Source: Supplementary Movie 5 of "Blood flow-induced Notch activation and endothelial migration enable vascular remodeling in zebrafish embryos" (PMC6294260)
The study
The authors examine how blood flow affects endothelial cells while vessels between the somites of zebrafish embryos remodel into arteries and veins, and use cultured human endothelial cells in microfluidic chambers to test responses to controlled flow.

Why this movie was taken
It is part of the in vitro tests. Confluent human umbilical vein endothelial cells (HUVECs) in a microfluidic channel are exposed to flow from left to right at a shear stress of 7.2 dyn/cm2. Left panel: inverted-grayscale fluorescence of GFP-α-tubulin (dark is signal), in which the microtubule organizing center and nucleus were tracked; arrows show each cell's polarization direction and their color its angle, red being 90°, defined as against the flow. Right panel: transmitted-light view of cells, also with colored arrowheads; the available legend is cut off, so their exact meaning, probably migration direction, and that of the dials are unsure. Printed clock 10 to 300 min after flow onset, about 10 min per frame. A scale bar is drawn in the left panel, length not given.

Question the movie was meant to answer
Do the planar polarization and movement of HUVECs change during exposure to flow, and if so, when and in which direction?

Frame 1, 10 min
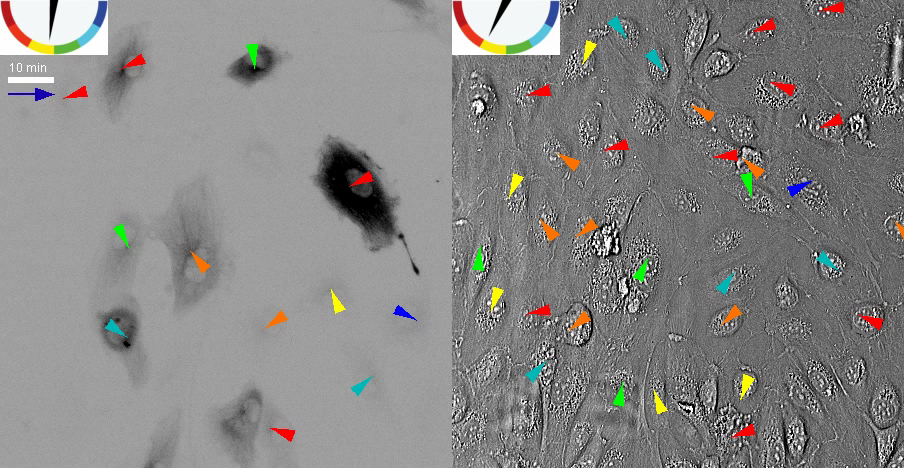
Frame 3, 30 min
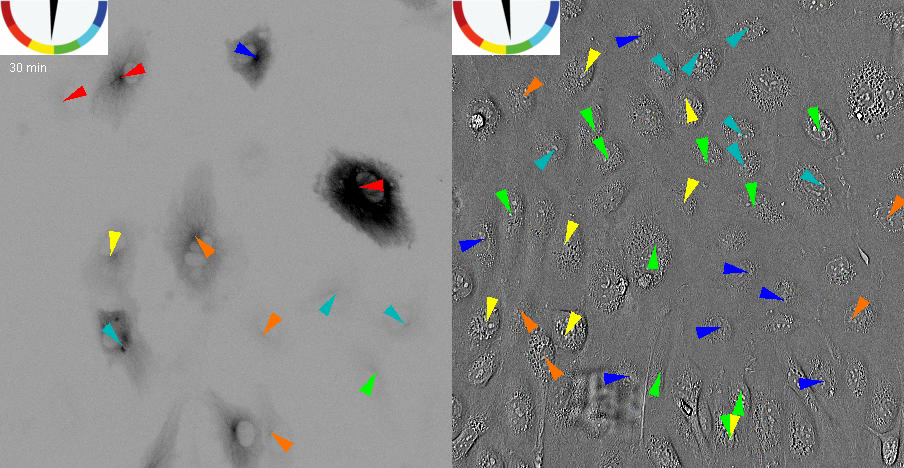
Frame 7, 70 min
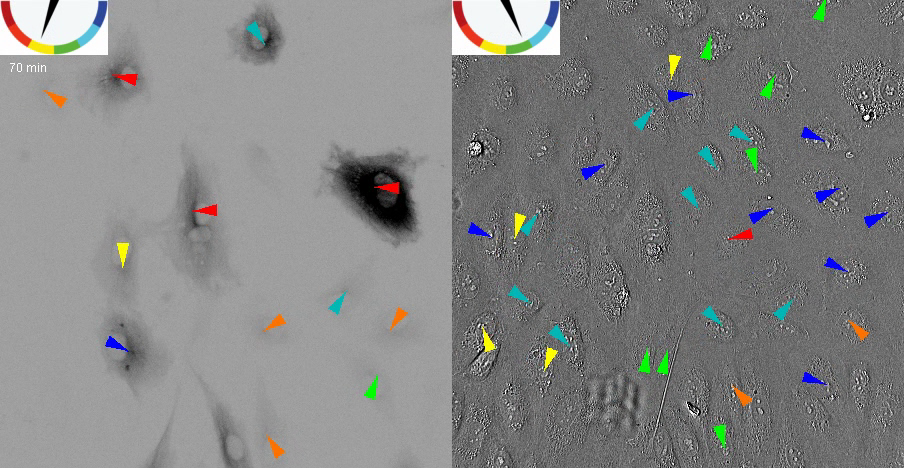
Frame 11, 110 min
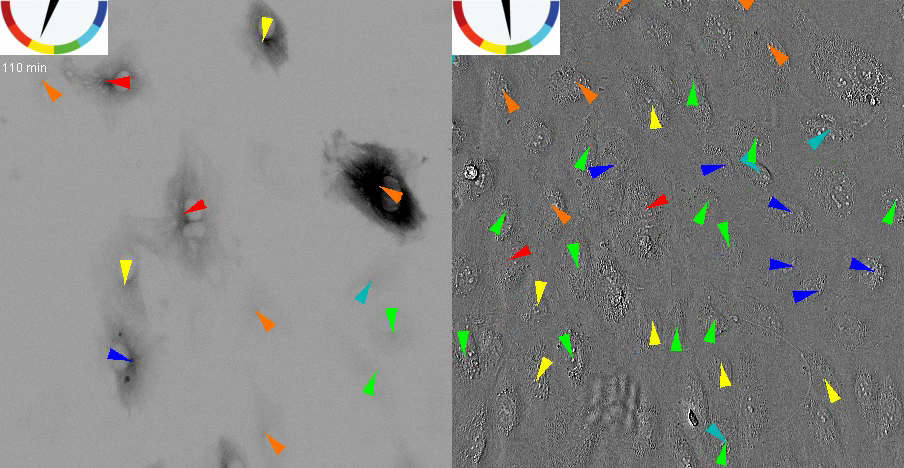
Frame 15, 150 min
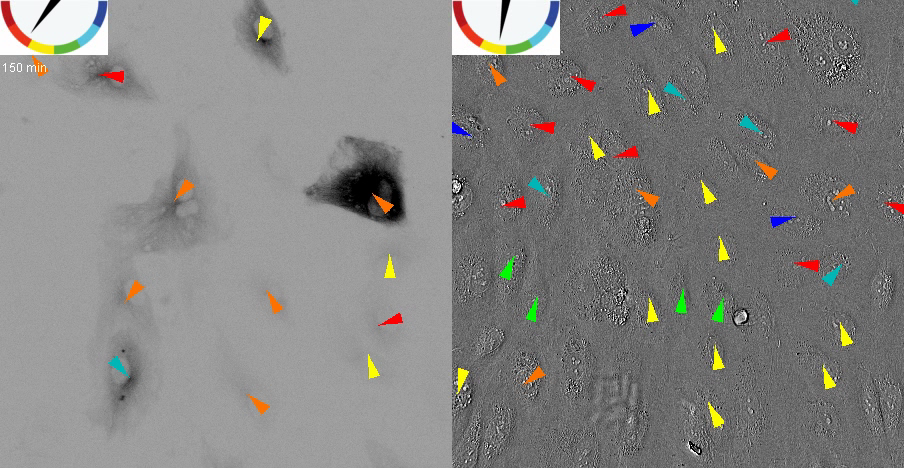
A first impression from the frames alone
The early downstream phase is concentrated in a contiguous patch of cells. Seen: from 30 to 110 min strongly downstream headings cluster in the central and downstream half of the field for many frames, while other cells mostly head crosswise or upstream. The strong cell, sliding downstream, lies in or beside this patch. Inference: its polarity-travel mismatch may come from being carried by a coherent group rather than from a missing second step inside the cell. Passive yielding of a weakly attached patch after flow onset could also do this.

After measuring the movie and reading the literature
A patch of cells drifts downstream together first
In the first two hours of flow, all eight tracks in one part of a single field of vessel-lining cells moved downstream, against 25 of 41 elsewhere, probably because touching cells tend to move alike, though no test here could separate that from a push by the starting flow.

The tests that would settle the cause cannot be run: there are no pre-flow frames, no second field at 7.2 dyn/cm2, and no images of adhesions, junctions or forces. What can be checked is whether the patch exists, and it does.

From 30 to 110 min, 8 of 8 track segments in the centre-right of the field move downstream, against 25 of 41 elsewhere; the patch averages about 3.5 px per 10 min, roughly 14 µm/h, the rest about 0.5 px. I drew the box after looking, so the fairer test is a scan over all locations: none of 2000 permutations matched it, although some segments may belong to one cell. Image correlation with the arrows masked finds the same block. Uniform drift cannot create that contrast, though drift in the mean is not excluded. Two measurements are weaker: headings alone are clustered in 5 of 9 frames, and a matched-window image correlation is only 0.04-0.06 for the early periods.

The most likely cause is ordinary: neighbours in a confluent sheet move alike. They do so again at 170-250 and 240-300 min, when the sheet heads upstream, weakly so in movie 6 at both shear stresses, and coordinated neighbours are reported for other endothelial cells under flow. Against this, clustering is strongest at 30-70 min and not significant at 110-170 min. Passive yielding at flow onset therefore stays open. It is weakened by the lack of an early downstream mean at 14.5 dyn/cm2; the later behaviour of the same region is mixed.

The strong cell is one case. Its whole outline shifts downstream with the patch while its MTOC points upstream. It then turns upstream about 30 min before its neighbours, and its velocity follows near cells no better than far ones. Being carried could explain the first part of its polarity-travel mismatch, but not the reversal; a delay inside the cell remains possible. Drag on the nucleus, shown earlier by the same laboratory in HUVECs, is another route to upstream polarity without upstream travel.

The paper plots a small early downstream dip in mean velocity at this shear stress, but the passages read do not discuss it, and its spatial arrangement appears in neither Figure 3 nor the supplements searched. What remains new is narrow: where one early patch lay in one field, and one cell that left it early. I score it as a new case of a known kind.

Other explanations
1. Passive yielding of a weakly attached patch to flow onset, about 20%. For: early, downstream, strongest in frames 3-7, whole strong cell translates; drag moves HUVEC nuclei downstream in earlier work. Against: no early downstream mean at 14.5 dyn/cm2 (Fig. 3e); no significant coherence in frames 1-3, though n=23 gives little power; the region is also less upstream than the rest at frames 17-22 (+0.04 against -2.10) and 23-29 (-0.86 against -1.42), but at 14-16 it is more upstream (-2.38 against -1.28), so this point is mixed. Decisive test, pre-flow frames, cannot be run.
2. Active guidance by neighbours through junctions, about 10%. Not separable from ordinary correlation without junction or traction data. Against: strong cell's coupling is no better to near than far cells.
3. Stage drift or focus change, about 10% as part of the field mean, under 5% for the patch. For: no trustworthy fixed landmark; grid mark, needle and crystal shift. Against: uniform drift cannot give a 3 px/frame contrast, and correlations subtract the mean; right-hand top and bottom blocks go slightly left (-0.39, -0.21), so it is not magnification.
4. Arrow selection or display, under 5%: not every cell is arrowed, but masked pixels find the same patch.

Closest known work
Nearest opened: PMC13731646 (passages): microvascular endothelial lines under impinging flow; neighbour displacement correlation length about doubles, with upstream migration. Same: neighbours move alike in endothelial sheets under flow. Differs: cell type, shear gradients, no downstream patch in the passages read. Left as new: only the location and direction of one early downstream patch in one HUVEC field, and one upstream-polarized cell leaving it early.
PMC3798183 (opened, passages): same lab, HUVECs, 7.2 dyn/cm2; drag moves nuclei downstream and gives upstream polarity. Differs: nucleus within a cell, not a patch.
PMC4109844 (opened, passages): clusters of coordinately moving cells in wounded tumour and epithelial sheets; no flow.
PMC7075903 (not opened, abstract only): swirl-like velocity correlations in confluent epithelium from uncoordinated motility; no flow.
PMC2600767, endothelial sheet migration: not in the open collection, not used as a test.

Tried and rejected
Whole-frame phase correlation and landmark matching for drift: match scores too low. First image-correlation run gave no output, replaced by a check. Movie 6 correlation at 86 µm and beyond was near zero; repeated with matched windows. Movie 6 contains repeated frames, so its speeds were not compared with the paper. Heading-only permutations were mixed, 5 of 9 frames; reported as counter-evidence. Focal adhesions and pre-flow frames are not in the files.

